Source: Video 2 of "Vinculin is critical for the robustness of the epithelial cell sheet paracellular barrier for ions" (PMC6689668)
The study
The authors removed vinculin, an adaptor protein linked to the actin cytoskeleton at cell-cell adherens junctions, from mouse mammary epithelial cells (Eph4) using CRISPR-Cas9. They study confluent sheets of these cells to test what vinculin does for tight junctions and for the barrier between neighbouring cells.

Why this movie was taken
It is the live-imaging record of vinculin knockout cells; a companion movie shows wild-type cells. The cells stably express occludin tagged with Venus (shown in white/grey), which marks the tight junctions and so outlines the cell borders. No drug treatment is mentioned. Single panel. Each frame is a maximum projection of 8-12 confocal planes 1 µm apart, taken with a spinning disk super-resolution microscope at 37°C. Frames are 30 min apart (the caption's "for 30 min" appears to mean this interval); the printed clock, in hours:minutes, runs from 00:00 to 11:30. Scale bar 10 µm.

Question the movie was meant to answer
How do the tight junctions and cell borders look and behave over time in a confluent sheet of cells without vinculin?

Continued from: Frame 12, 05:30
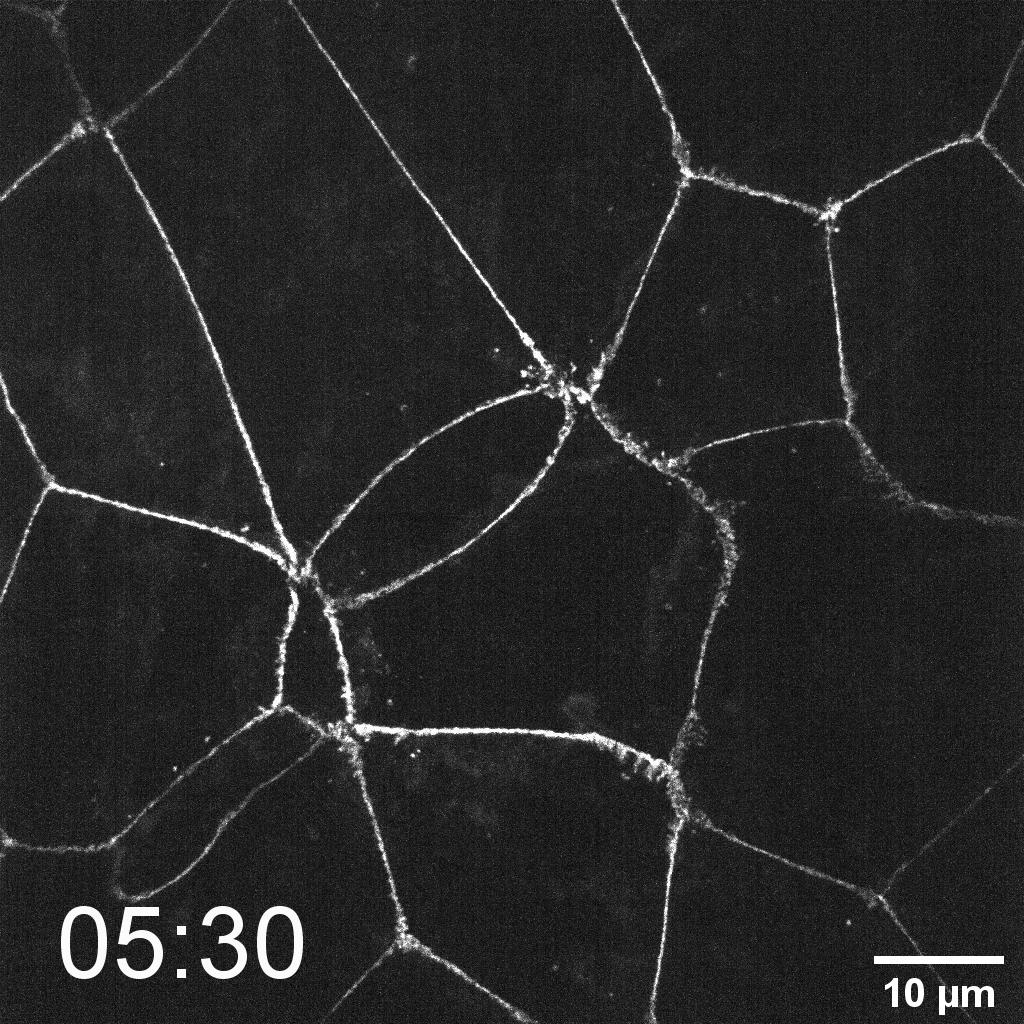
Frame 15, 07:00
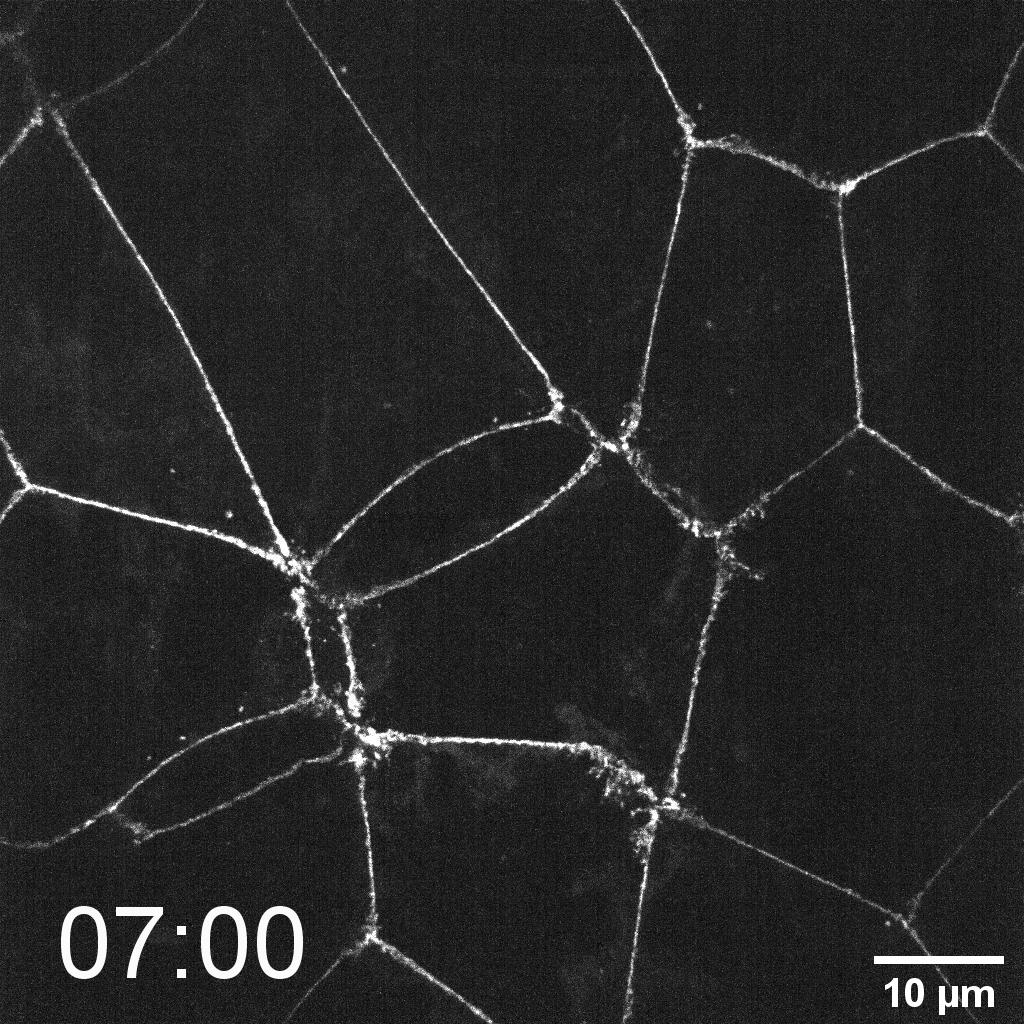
The sheet has pulled one border almost out of existence: the pulsing short border at the central cell's lower far corner had collapsed by 06:30, leaving four cells meeting at nearly one point. Actomyosin shortening probably drove this and could precede neighbour exchange, but no new border is visible. Beside it, the occludin comb has become a dense mesh, and a tuft has appeared on the border below, so membrane and strands probably pile up where border is lost.

The small cell has begun a marked apical shrinkage, from about 45 to 25 µm², as its base narrowed from about 5.5 to 3.5 µm. A faint ring of occludin about 11 µm across, well outside its bright border, suggests a wider cell body beneath the neighbours, so the apex may be constricting over a body that stays in place. Occludin is beaded and broken at its corner beside the central cell. My suggestion of mending there looks premature; leakage remains untested.

The central cell's upper far corner slid onto the old kink. The far side is now straight, with spikes persisting at the corner, as the neighbour above again gained roughly a quarter in apical area and its arched border straightened. The lens cell's crowded end reopened to about 5 µm and its scattered occludin points largely cleared, so that disruption was transient.

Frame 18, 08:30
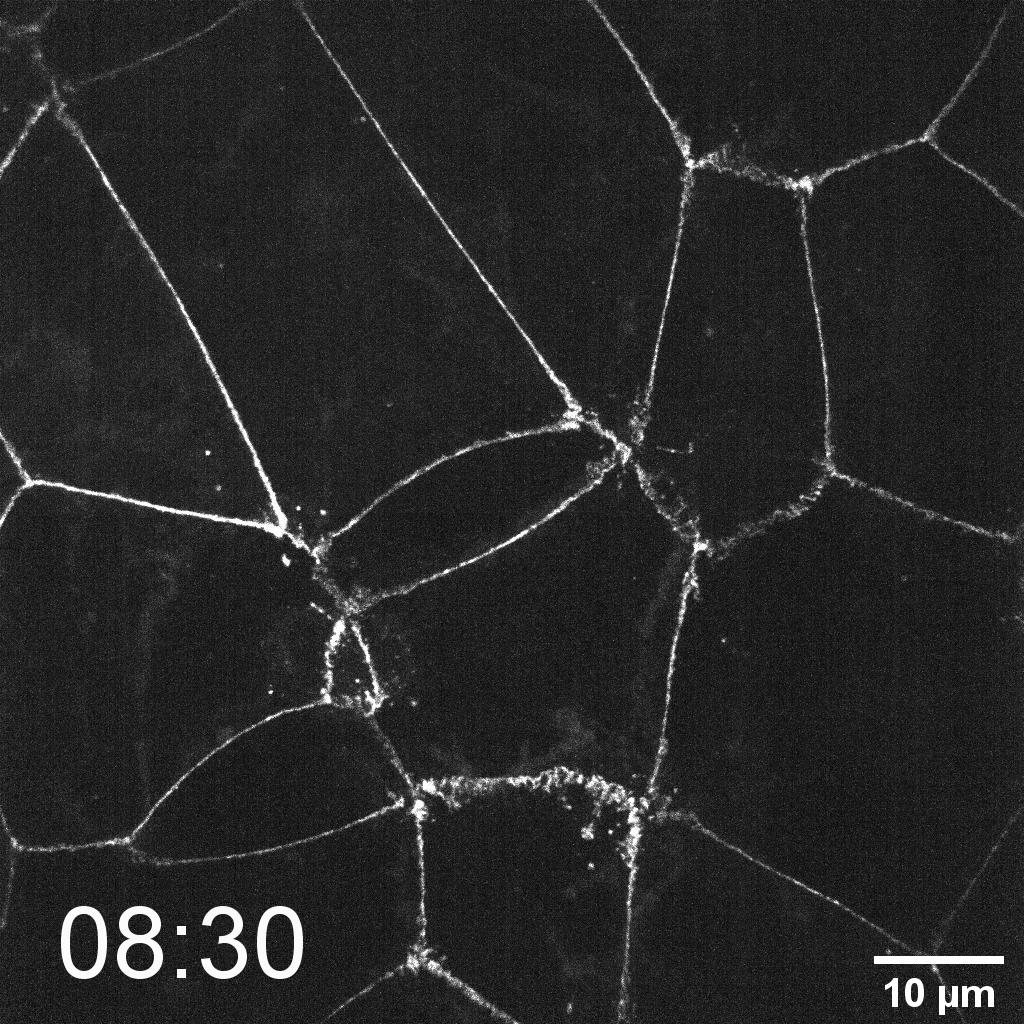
The sheet is exchanging neighbours around the small cell, whose apical area fell from roughly 25 to 14 µm². Its border with the cell outside it showed almost no occludin at 07:30, then reappeared by 08:00 with its upper end moved to the lens cell's near corner. That outside cell now borders the lens cell, while the small cell tapers to a point there. Part of the lens cell's arched border dimmed to less than half and recovered in the same frames, so the junctions probably tilted or moved out of the imaged planes; a transient junction break is possible but less likely. The outside cell has also built a short new border, about 3 µm, with the cell across the lens cell's arch. Shrinkage and scattered occludin points could mark constriction with membrane uptake, or early extrusion.

Below, the narrow cell roughly doubled its apical area, and its contact with the central cell grew from about 2 to 7 µm, as a thin, dim border.

The central cell's lower border shortened from about 24 to 17 µm, fastest after 08:00, and occludin spikes now run along its whole length. Two shortening borders of the neighbour above also frayed. Together these favour folding during contraction more than I allowed at 04:30, though sideways pulling may contribute.

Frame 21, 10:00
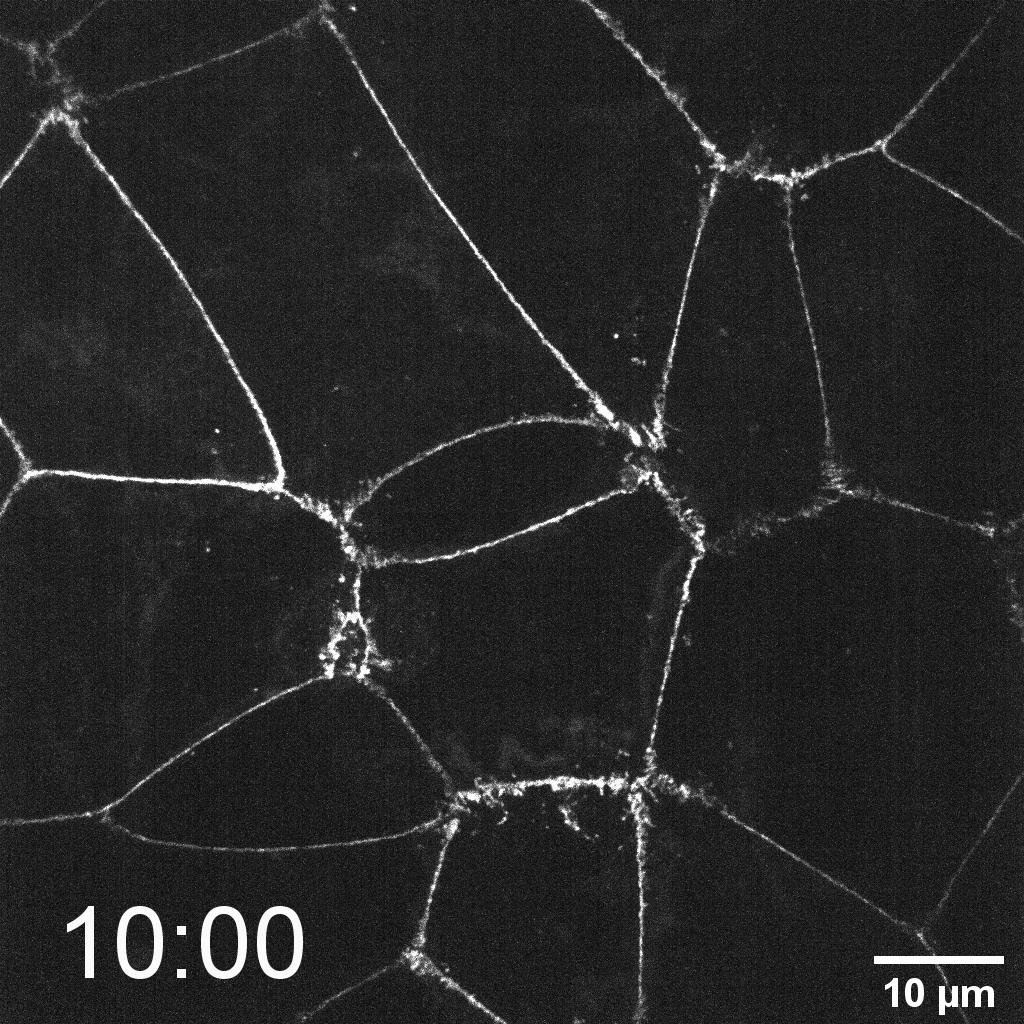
The neighbours are closing around the small cell and sealing to one another as it shrinks. Its apical area has fallen again, from about 14 to 8 µm². By 10:00 its tip has come away from the lens cell, and a new border about 4 µm long joins the cell outside it to the central cell. Occludin there was short and ragged at 09:30 but is now an almost continuous line, so these cells can build a new junction without vinculin. The outside cell's other new border, with the cell across the lens cell's arch, has lengthened from about 3 to 5.5 µm. The small cell keeps three neighbours inside a rough, crowded occludin ring. In vinculin-containing EpH4 cells, neighbours likewise form new tight junctions before the old ones are lost when a dying cell is extruded (PMC12289309). This strengthens the case for extrusion, though apical constriction alone could look the same.

The narrow cell below has taken up space, growing by roughly 40%, and its contact with the central cell lengthened from about 7 to 11 µm.

The central cell's lower border contracted further, from about 17 to 15 µm. Occludin along it was roughest around 09:00, then drew into a straighter, more compact line with a few longer threads reaching into the cell below. Tension probably pulled in much of the folding; the threads may be tethered strands or membrane left behind.

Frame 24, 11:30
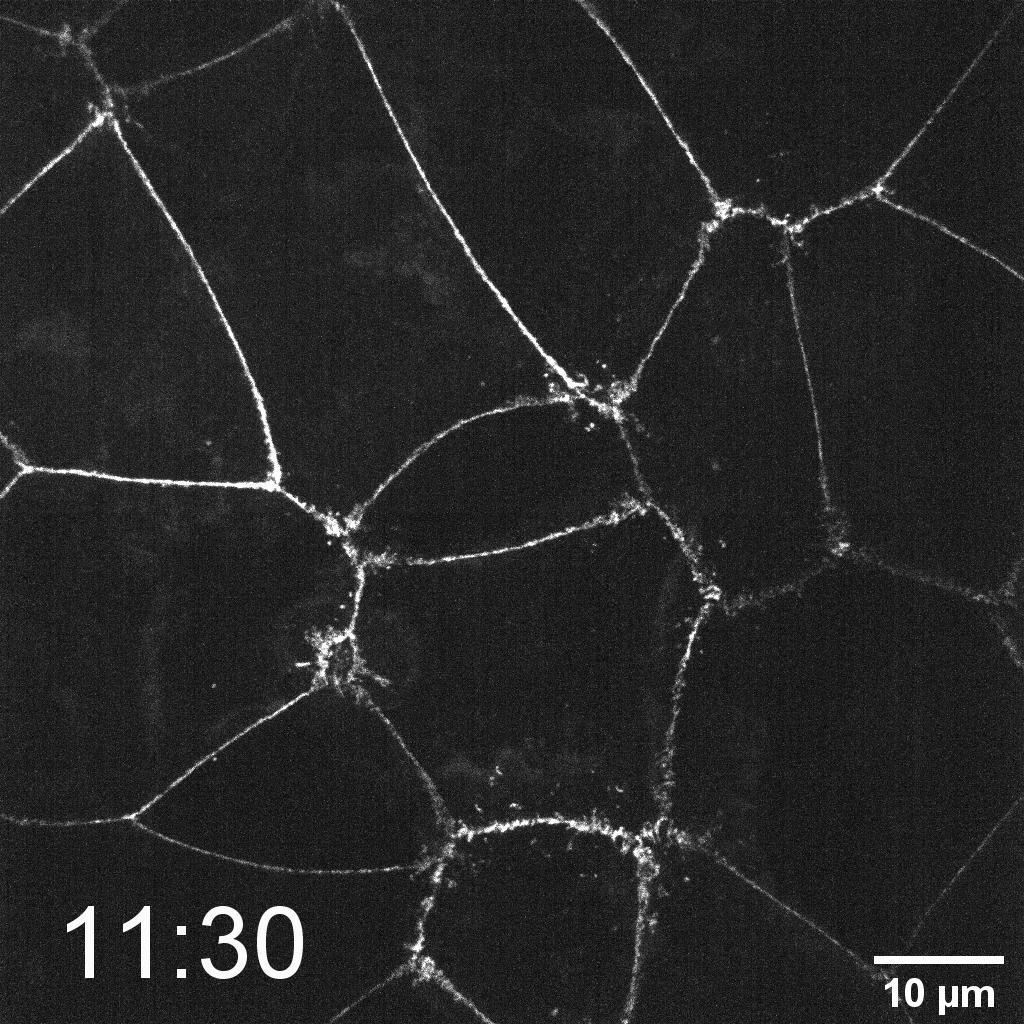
The sheet is making another neighbour exchange, now at the lens cell's far end. At 07:00 the central cell still met the cell beyond that end along a border under 2 µm. That contact is lost, and the lens cell has joined the neighbour above along a new border that grew from about 3 µm of faint patches at 10:00 to a thin line of about 7.5 µm, clearest from 11:00. Until 10:30 occludin there was so sparse that this was the weakest-looking spot in the sheet, though a leak cannot be inferred. A border running away from the upper corner shortened from about 21 to 16 µm, and contraction there probably pulled the corner along. The lens cell gained roughly 15–20% in apical area, so early extrusion, raised at 02:00, now looks wrong for that cell.

The small cell stopped shrinking at 7–8 µm² and rounded up, with occludin spikes radiating into its neighbours. The faint wider ring around it persists, so its body probably still lies in the sheet; extrusion remains incomplete and unproven. The new border beside it lengthened to about 5 µm.

The central cell's lower border lost its long threads by 11:00; occludin points now lie inside the cell, perhaps internalized, and the border has smoothed although its length held near 15 µm. Vinculin-deficient cells thus rebuild and exchange borders, but with recurrent junction disorder. The wild-type companion sheet also reshapes, with smoother borders; barrier function needs permeability tests.

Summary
These epithelial cells are joined by tight junctions, seen with occludin-Venus, and probably pulled by actomyosin at the adherens junctions below. Without vinculin, the sheet stayed connected for 11.5 hours but kept remodelling. Early on, borders deformed in partly reversible pulses: the lens-shaped cell's apical area fell from about 260 to 145 µm² between 01:00 and 02:00 and then fluctuated, while the neighbour above swelled by a third and returned by 03:30; the narrow cell drew in by 04:30 and re-extended by 05:30. A short border beside the central cell contracted, recovered, contracted again and had collapsed by 06:30.

Cells also exchanged neighbours. By 05:30 the lens and small cells shared a border where both had faced another cell. The small cell's apical area then fell from about 45 µm² (05:30) to 25 (07:00) and 7–8 (10:00). As it left the lens cell, the central cell and the cell outside formed a new border, about 5 µm long by 11:30. From 09:30 the lens cell and the neighbour above built another, about 7.5 µm long. Meanwhile the central cell's lower border shortened from about 24 to 15 µm (07:00–10:00). Occludin repeatedly frayed into combs, tufts and points, most often at short or shortening borders and crowded corners, and some of these cleared.

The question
Largely answered for appearance and behaviour. Without vinculin, tight junctions still outline every cell and are mobile: they shorten, lengthen, bow and rebuild. Their organization is uneven, with thin, straight borders beside ones with frayed or spiky occludin. This shows at 00:00 around the small cell, at 04:30 beyond the central cell's upper corner, at 07:00 in the lower corner's mesh, and at 09:00 along the lower border. The wild-type movie also reshapes, but its borders look smoother: averaged over the movie, occludin lying off the border line is about twice as abundant in the knockout field. That fits an effect of vinculin loss on junction order, with only one field of each. Occludin was patchy at the small cell's corner and, until 10:30, where the lens cell's newest border formed. One of the small cell's borders nearly lost signal at 07:30, but part of another border dimmed with it, so a tilt out of the imaged planes is likely. The movie cannot show whether any such place leaks; that needs permeability measurements.

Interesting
First, occludin may record a border's length history. On three borders of the central cell, fraying was greatest when the border was short. As the lower border fell from about 25 to 16 µm, occludin per length rose by roughly 40%, then returned by 11:30 with length nearly constant. Occludin may concentrate when membrane is lost faster than it is removed, and clear later. Moderately sure: the upper border kept fraying after shortening had stopped, at 04:30, and the far side shortened from 05:30 to 07:30 with little fraying. FRAP, a membrane marker and the same analysis in wild-type cells would test it.

Second, several combs point mainly into one neighbour, as at 04:30. That cell's actin may pull unequally on weakly anchored strands, or the membrane may fold to one side. In alveolar cells similar spikes bud vesicles and accompany leak (PMC4962485). Low confidence. Mosaic sheets of knockout and wild-type cells, live actin and myosin imaging, local laser cuts and vinculin re-expression could separate these.

Third, neighbours sealed to one another as the small cell shrank, perhaps keeping a barrier during extrusion, as EpH4 cells do around dying cells (PMC12289309). The new border is clear, but extrusion is uncertain: shrinkage paused by 11:30, and a faint ring about 11 µm across suggests that a wider body remains below the small apex. Longer imaging in depth, with a caspase reporter and a permeability tracer, would test it.

